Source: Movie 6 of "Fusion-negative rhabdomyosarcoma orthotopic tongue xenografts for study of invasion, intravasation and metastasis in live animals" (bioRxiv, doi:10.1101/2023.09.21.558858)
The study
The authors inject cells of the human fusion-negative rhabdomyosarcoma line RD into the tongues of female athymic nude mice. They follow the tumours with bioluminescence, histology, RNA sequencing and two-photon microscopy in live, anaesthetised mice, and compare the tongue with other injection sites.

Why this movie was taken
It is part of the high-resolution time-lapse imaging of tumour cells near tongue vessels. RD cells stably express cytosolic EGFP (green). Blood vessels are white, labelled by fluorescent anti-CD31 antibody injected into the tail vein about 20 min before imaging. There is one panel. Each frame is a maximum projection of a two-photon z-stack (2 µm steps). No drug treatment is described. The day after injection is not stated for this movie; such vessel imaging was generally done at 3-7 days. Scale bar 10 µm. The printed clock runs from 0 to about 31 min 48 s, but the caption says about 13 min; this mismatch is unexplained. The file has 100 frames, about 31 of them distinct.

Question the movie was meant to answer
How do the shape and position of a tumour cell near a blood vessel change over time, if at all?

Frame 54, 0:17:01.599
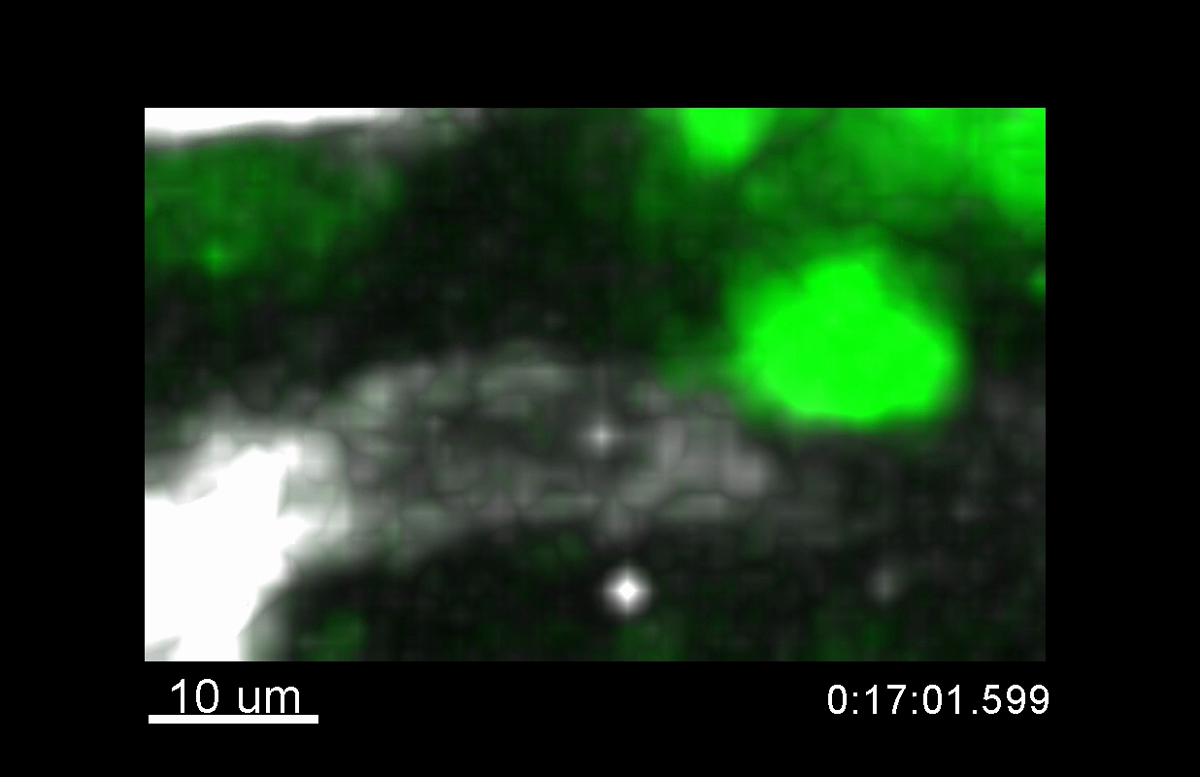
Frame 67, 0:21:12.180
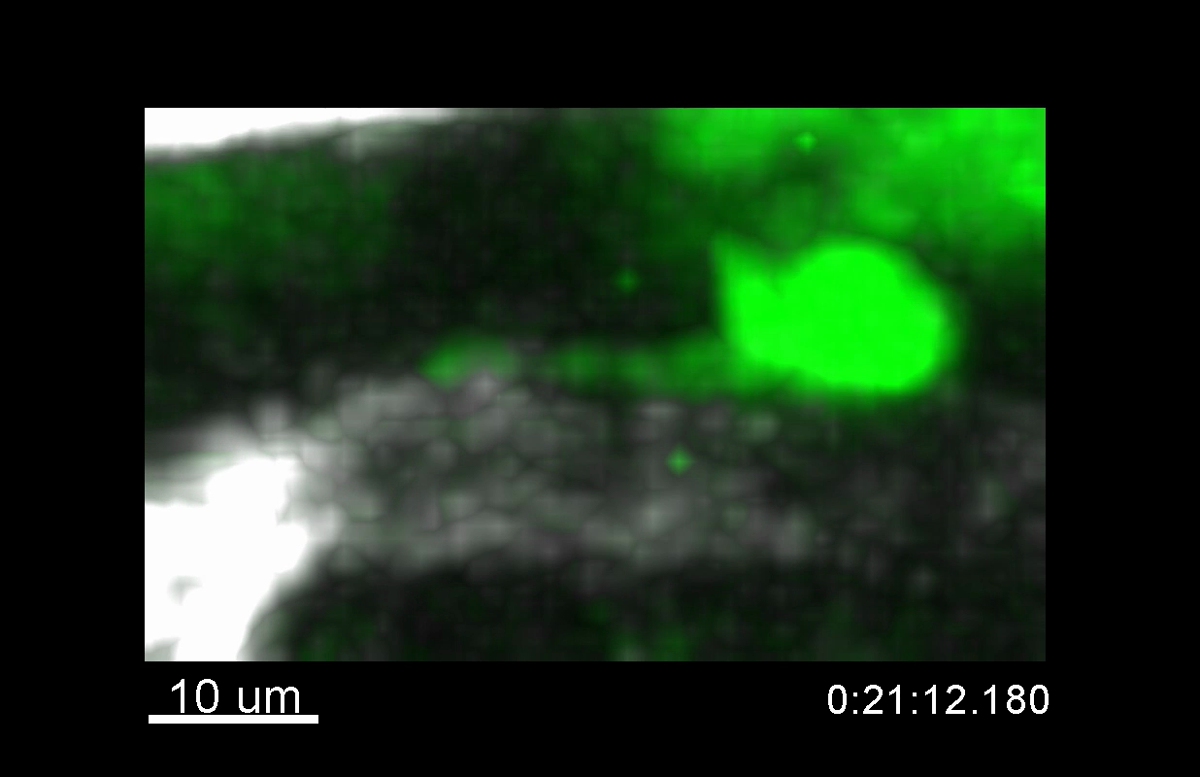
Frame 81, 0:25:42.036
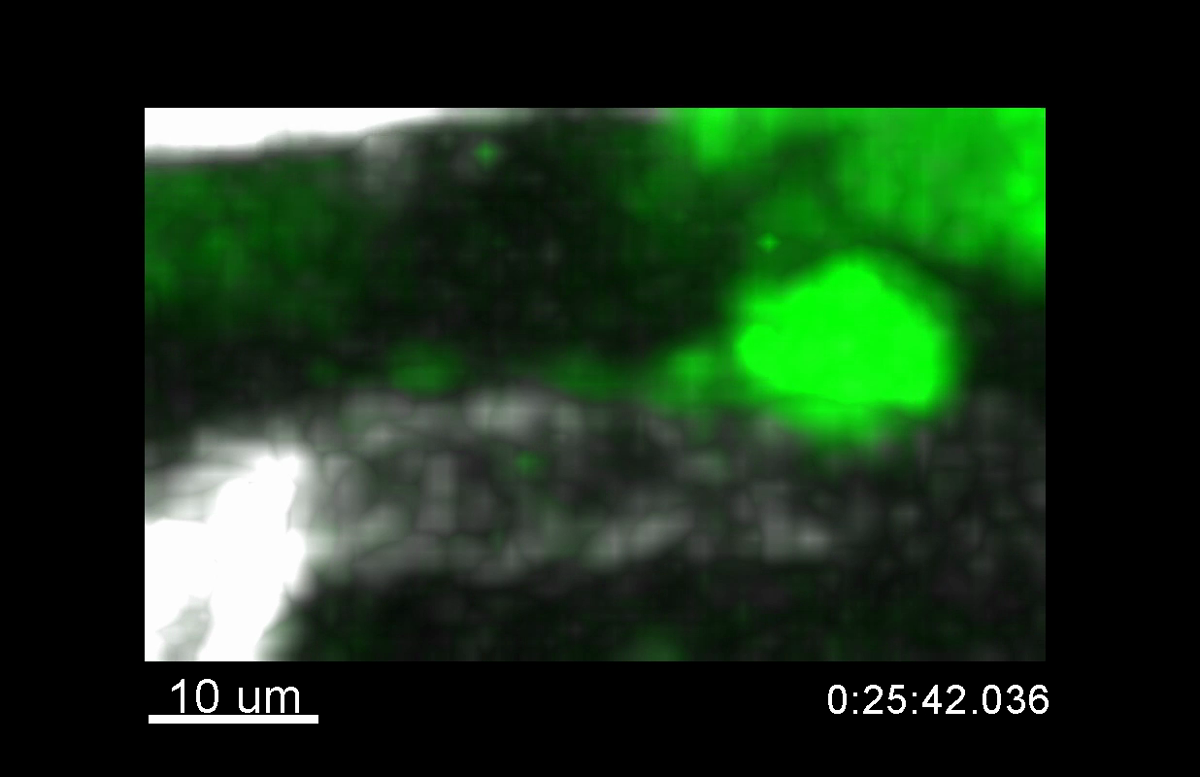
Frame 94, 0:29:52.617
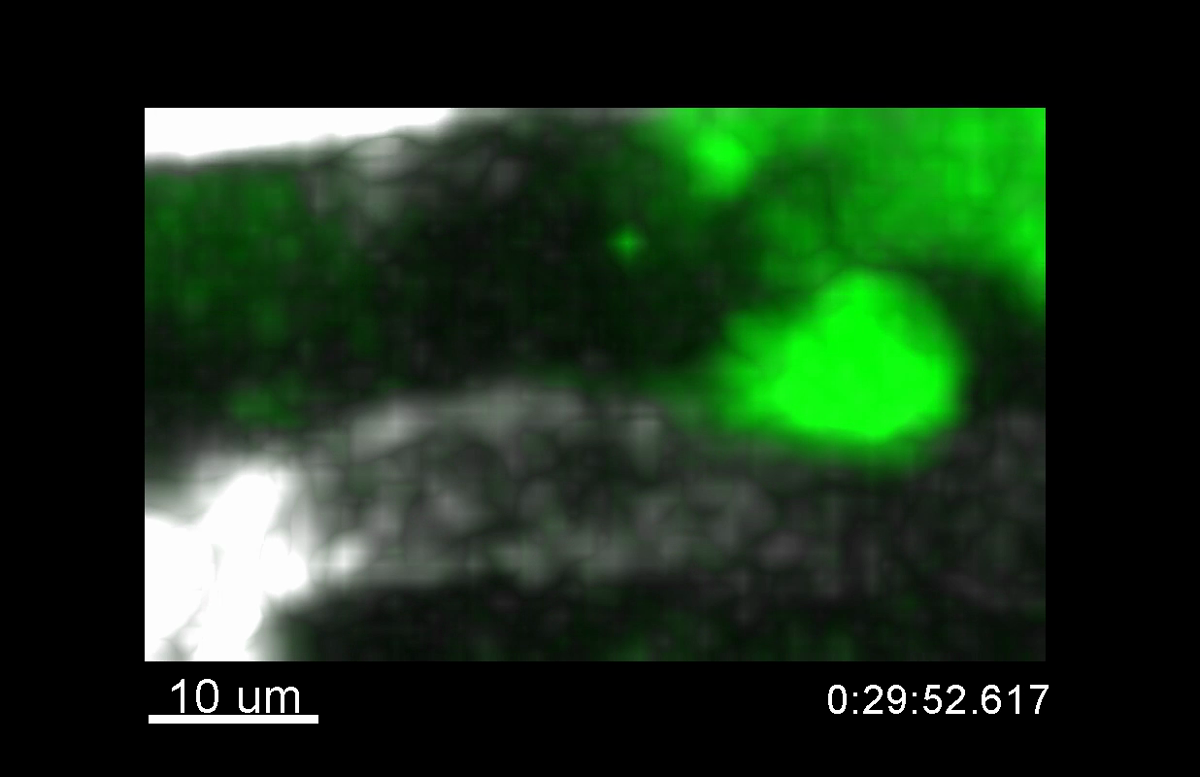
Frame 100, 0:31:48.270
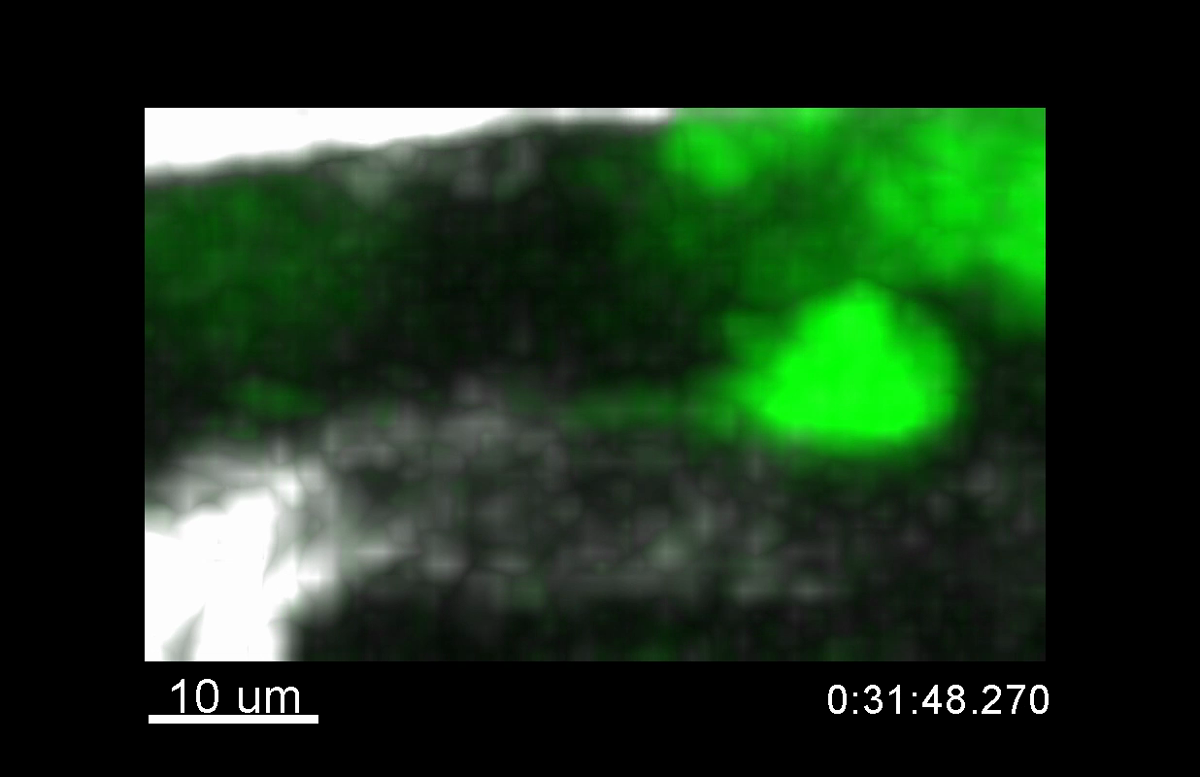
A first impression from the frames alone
Anchored tumour cell sends out a process more than twice its body length while its body does not travel. In the frames the outermost EGFP moves from about 18 µm from the body (21:12) to about 25 µm (25:42) and nearly 30 µm (28:54), then holds. The far edge of the body and the strongly labelled vessel barely move along this axis. The authors call the structure an invadopodia-like protrusion along the vessel. Its length, thinness, swellings and stop without body movement would equally suit a filopodium-like sensor, a tumour-microtube-like process or an anchor (inference). Continuity over the outer half rests on one faint trace at 30:50.

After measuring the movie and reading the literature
Tumour cell reaches along vessel while body stays
One green rhabdomyosarcoma cell beside a tongue blood vessel first shortens a stub, then sends a thin process about 20 µm, and possibly 30 µm, along the vessel while its body stays put along that direction; the paper already reports and pictures this extension.

One tumour cell beside a tongue vessel puts out a thin green process toward the strongly labelled vessel segment. The test that would settle whether the outer part belongs to this cell, single z-planes, cannot be run on projected frames. What can be measured partly supports it and partly speaks against it.

The first reader's distances hold. Using green minus red in 31 distinct frames, the outermost EGFP lies about 19 µm from the body at 21:12 and about 30 µm at 28:54, then stays within 1 µm. The body core moves less than 1 µm along that axis and the strong vessel segment about 1 µm; across it, tissue and body drift downward. The core is about 11 µm wide, so the reach is nearly three widths if the patch is part of this cell.

That condition is the weak point. At low threshold an unbroken link of about 20-23 µm shows in three frames; at higher threshold it shortens. With the bead left out, the link at about 30 µm is clear in 1 of 5 frames, weak in 2 and absent in 2, and it is also missing at frame 77. Dots lie ahead of the stub in frames 41, 44 and 61, and none appear in control bands. A detached piece, or a process already there but too faint to see, is therefore not excluded. My reading is still one growing process, at about 70% for the full length. Before it, the same side of the cell shortened a stub from 9.5 to 5.7 µm.

Cause and type are untested. Cytosolic EGFP shows shape, not actin, proteases or membrane. 'Invadopodia-like', filopodium and microtube all fit. 'Anchor' is unsupported: nothing shows adhesion or load, and half an hour cannot show that the body never follows.

Other movies agree in kind only. In Movie 7 a tip lengthens about 8.7 µm in 10.5 min against a neighbouring cell. In Movie 4 a tip spreads on a lymphatic while its root stays. In Movie 5 the cell itself travels.

The finding is the paper's own. Text and caption state it, and Fig. 7J shows this cell with arrowheads on stub, retracted stage, extension and distal patch. The figure's times match the 31-minute clock, so the caption's 13 minutes is probably an error. Vessel-tracking melanoma, vessel-crossing invadopodia and tumour microtubes are known elsewhere. What remains is measurement from one cell. I score it low.

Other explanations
1. Separate or detached EGFP object (fragment, EGFP-laden host cell, another tumour cell) moving along the vessel beyond the tip: about 20%. For: dots ahead of the stub in 3 frames, 0 in controls; dark gap in 2 of 5 late frames and at f77. Against: link at f67-74 and f97. Pinching off after f74 is included and not excluded.
2. Process already long at 0:00, below detection or outside the cropped depth, then filled or brought into view: about 20% for part of the length (overlaps with the best explanation). For: the same dots; fading at f54, f58, f84 and f87; body-position jumps at f48, f54 and f58, suggesting depth shifts. Against: f1-25 averaged show nothing in the track, where f67-81 averaged do.
3. Drift or vessel-channel bleed-through: under 3%. Signal survives green minus red, and body and strong vessel hold on this axis.
4. Bleaching: body area falls, so the link may be lost from view rather than retracted; not separable here.
5. Invadopodium in the strict sense: untested, no marker or matrix readout.

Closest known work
Nearest: the source preprint (opened): same cell, event and figure. Left as new: only length, rate, hold and the uncertain link.
PMC6756237 (passages opened): breast cancer cells in chick membrane form and retract Tks5-rich protrusions, with velocities measured. Same: protrusion at a vessel, extension and retraction. Differs: from inside the vessel through the wall, marker-proven.
PMC4822155 (passages opened): GFP melanoma cells elongate singly along the outer vessel surface in mouse brain. Same: tracking outside vessels. Differs: snapshots over weeks, whole cells.
PMC7226329 (review passages opened): tumour microtubes in live mouse brain, 1-2 µm thick, up to >500 µm, hours to over 100 days; nanotubes <1 µm, up to about 100 µm, minutes to 60 min. Same: long thin processes. Differs: tumour type, networks, lifetime.
PMC12339728, PMC6041265 (abstract openings only): tumour cells on the outer side of vessels in zebrafish.
No rhabdomyosarcoma precedent with process kinetics appeared in 10 searches of titles and abstracts.

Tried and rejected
Phase-correlation registration failed on a library option; direct edges used. Plain high-gain green view is swamped by the white vessel. The straight-line continuity test missed the f97 trace, perhaps because it is bowed. The first best-path test included the bead at f74-81 and had early-frame excesses over its nulls (outer window f38 and f41; inner f28, f41 and f51), so it was rerun with the bead left out, 12 nulls per frame and 14 early-frame nulls. A first Movie 7 tip measure was confounded by drift and redone.

